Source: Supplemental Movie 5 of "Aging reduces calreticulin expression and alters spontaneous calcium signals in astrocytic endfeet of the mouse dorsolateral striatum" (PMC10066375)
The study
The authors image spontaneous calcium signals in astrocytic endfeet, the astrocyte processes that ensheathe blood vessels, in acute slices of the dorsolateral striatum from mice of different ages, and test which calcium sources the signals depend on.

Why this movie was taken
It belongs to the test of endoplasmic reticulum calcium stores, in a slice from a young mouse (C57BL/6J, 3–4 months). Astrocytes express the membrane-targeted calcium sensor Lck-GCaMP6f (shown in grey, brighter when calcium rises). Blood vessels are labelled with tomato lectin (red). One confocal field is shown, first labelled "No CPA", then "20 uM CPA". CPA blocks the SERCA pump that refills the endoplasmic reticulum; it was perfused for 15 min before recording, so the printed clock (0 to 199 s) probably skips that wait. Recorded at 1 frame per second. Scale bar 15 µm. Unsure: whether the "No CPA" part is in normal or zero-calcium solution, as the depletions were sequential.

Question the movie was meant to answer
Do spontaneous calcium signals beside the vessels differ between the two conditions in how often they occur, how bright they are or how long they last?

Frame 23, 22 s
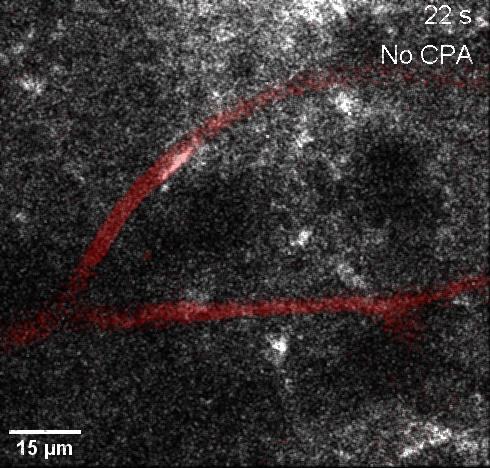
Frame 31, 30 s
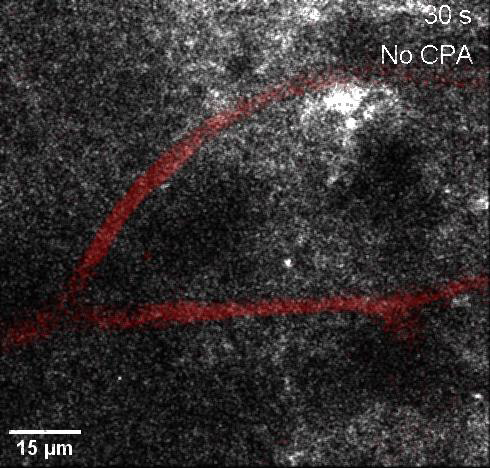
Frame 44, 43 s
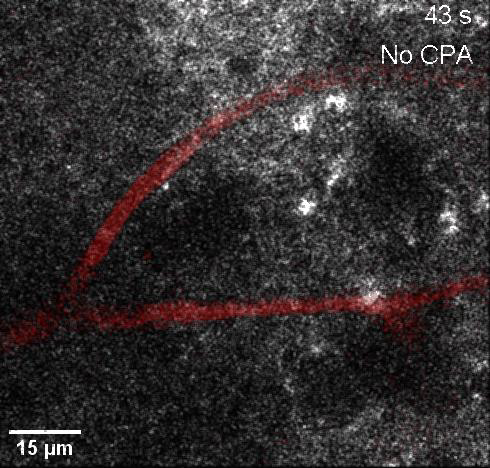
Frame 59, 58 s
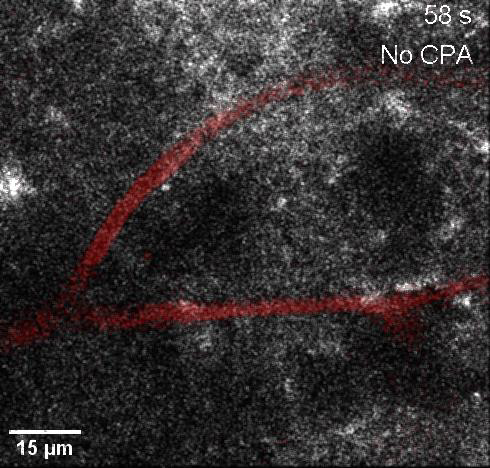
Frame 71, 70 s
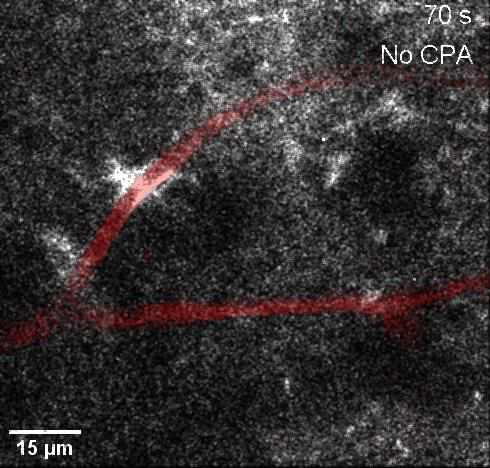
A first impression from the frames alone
CPA may spare initiation while removing recruitment. Seen: baseline events at the upper endfoot (69-83 s), beside the far part of that branch (22-48 s) and below the lower branch (84-94 s) expand to about 10-15 µm or more. At or near these sites CPA events remain small (134-136, 136-140 and 175-183 s), and a tiny spot also fires just before the lower spur at 147-148 s. Small-event counts are similar in both parts at the lowest threshold, whereas active area falls about 11-fold. Established: IP3-receptor release is regenerative and needs filled stores. Inference: membrane entry may light the spark, and store release may turn it into a shared event. The perisomatic arc is a counterexample, so the rule may hold mainly near vessels.

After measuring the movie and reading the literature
Fewer, weaker, mostly small flickers after store block
In one young mouse slice, running down the internal calcium store left 76 mostly small calcium events where there had been 148, including all of the widest ones, so starts were not simply spared, and whether spreading failed separately from brightness is not settled.

Endfoot calcium can enter through the membrane or leave the endoplasmic reticulum. The first reader proposed that CPA, which empties the reticulum, spares the start of an event and removes its growth.

What speaks against it comes first. Counts are alike only at the noise floor. Merged events fall from 148 to 76 at 5 SD and from 88 to 16 at 8 SD. When I cut every baseline event down to its start but kept its brightness, 47-58 small events survived at 8 SD, where the real CPA part has 14. Starts are therefore not simply spared. The spur pair also fails, since its CPA spot was silent before.

The other half is seen. Components above 50 µm² go from 14 to 0, and active area falls 15-fold. At the upper sheath the active area drops from 265 to 21 µm², at the lower territory from 103 to 7 µm², both with dimmer centres. Close to vessels, small events persist at 5 and 6 SD but not at 8 SD.

Is lost width merely lost brightness? Halving baseline brightness fits at 8 SD, but only if I leave out the three largest components, and it leaves too few small events at 5 SD. CPA events are also narrower at half maximum than dimmed ones, though few are compared and baseline peaks are clipped. Brightness-matched areas are similar, but a simulated loss of spread gives overlapping values, so that test decides little. Both pure models fail; a mixture of weaker or fewer starts and loss of wide events is the best reading.

Of two other CPA movies, one repeats: middle-aged Movie 6 goes from 56 small and 24 large events to 52 and 0 at 6 SD, although small ones fall from 50 to 20 at 8 SD and the field jumped over 20 px. Movie 7 had no large events to lose. Zero calcium in young Movie 1 halves both sizes.

The cause is untested. There is no vehicle wait or second blocker; the resting structure changed between parts (correlation about 0.6); start-site reuse could not be tested. One field per condition supports no statement about young mice in general.

The paper reports unchanged frequency with lower amplitude and duration, and plots area by age only. The nearest mechanism I opened is endothelial: CPA slows and weakens waves started by entry. What is left is event width after CPA in two movies.

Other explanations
1) First reader's strict form (entry lights a spark, stores recruit; starts spared): about 0.1. AGAINST: local-only simulation overpredicts events; counts fall 2- to 5.5-fold. FOR: near-vessel small counts hold at 5-6 SD; Movie 6 small counts hold at 6 SD; lower-site pair on the same patch.

2) Uniform dimming plus chance absence of giants: about 0.2. FOR: the 8 SD fit above; brightness-matched CPA and baseline events have similar areas (peak 70-100: 3.4 against 3.9 µm²; 100-130: 7.8 against 10.1). AGAINST: that matching is weak, since simulated local-only events give 3.4 and 5.0 µm² (window 1.5 µm) and so overlap; CPA half-maximum areas (6.7, 8.8 µm²) are narrower than dimmed baseline events (13.5, 32.8; n=30 and 8); Movie 6 does not fit, 52 small/0 large against 19/4 at factor 0.5 and 19/0 at 0.4.

3) Focus change as main cause: about 0.1; contributor about 0.4. FOR: structural correlation about 0.6. AGAINST: CPA part is sharper.

4) Rundown with time: about 0.05. Activity is not stationary (30 to 10 clusters within CPA; baseline 56 to 62). No vehicle movie exists among those opened.

UNTESTABLE: reuse of baseline start sites. CPA events are no nearer than chance (5.99 µm, null 6.33), but baseline halves do not predict each other either. Age: one movie per age.

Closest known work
PMC10066375 (opened): same movie; frequency not significantly changed, amplitude and duration lower. Left as new: loss of wide events after CPA, in 2 movies.
PMC6692577 (opened), nearest mechanism: endothelial TRPV4 entry amplified by IP3-receptor release into waves; CPA lowers wave occurrence, speed (8.6 to 3.6 µm/s) and amplitude (0.48 to 0.17). Differs: endothelium, agonist-evoked.
PMC8533159 (opened): review; entry amplified by store release in astrocytes. It cites Dunn et al. 2013, whose title states TRPV4-stimulated calcium-induced release in astrocytic endfeet, and Srinivasan et al. 2015 on Ip3r2-/- astrocytes; neither opened, and either may already contain the point.
PMC6726244, PMC8216559, PMC11135129: search summaries only.

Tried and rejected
Equality of counts: only at 4 SD. Flat noise map: many inverted-signal detections. Start-site reuse: positive control failed. Brightness-matched area as a test of spread: its positive control overlaps the real data, so it decides little. Dimming as sufficient cause, my first conclusion: withdrawn after Movie 6 and half-maximum areas. Fisher test of large:small, 78:38 to 36:4 (p=0.006 at 6 SD), but p=0.35 at 8 SD; zero calcium p=1.0; events not independent. Noise mismatch and bleaching: small.

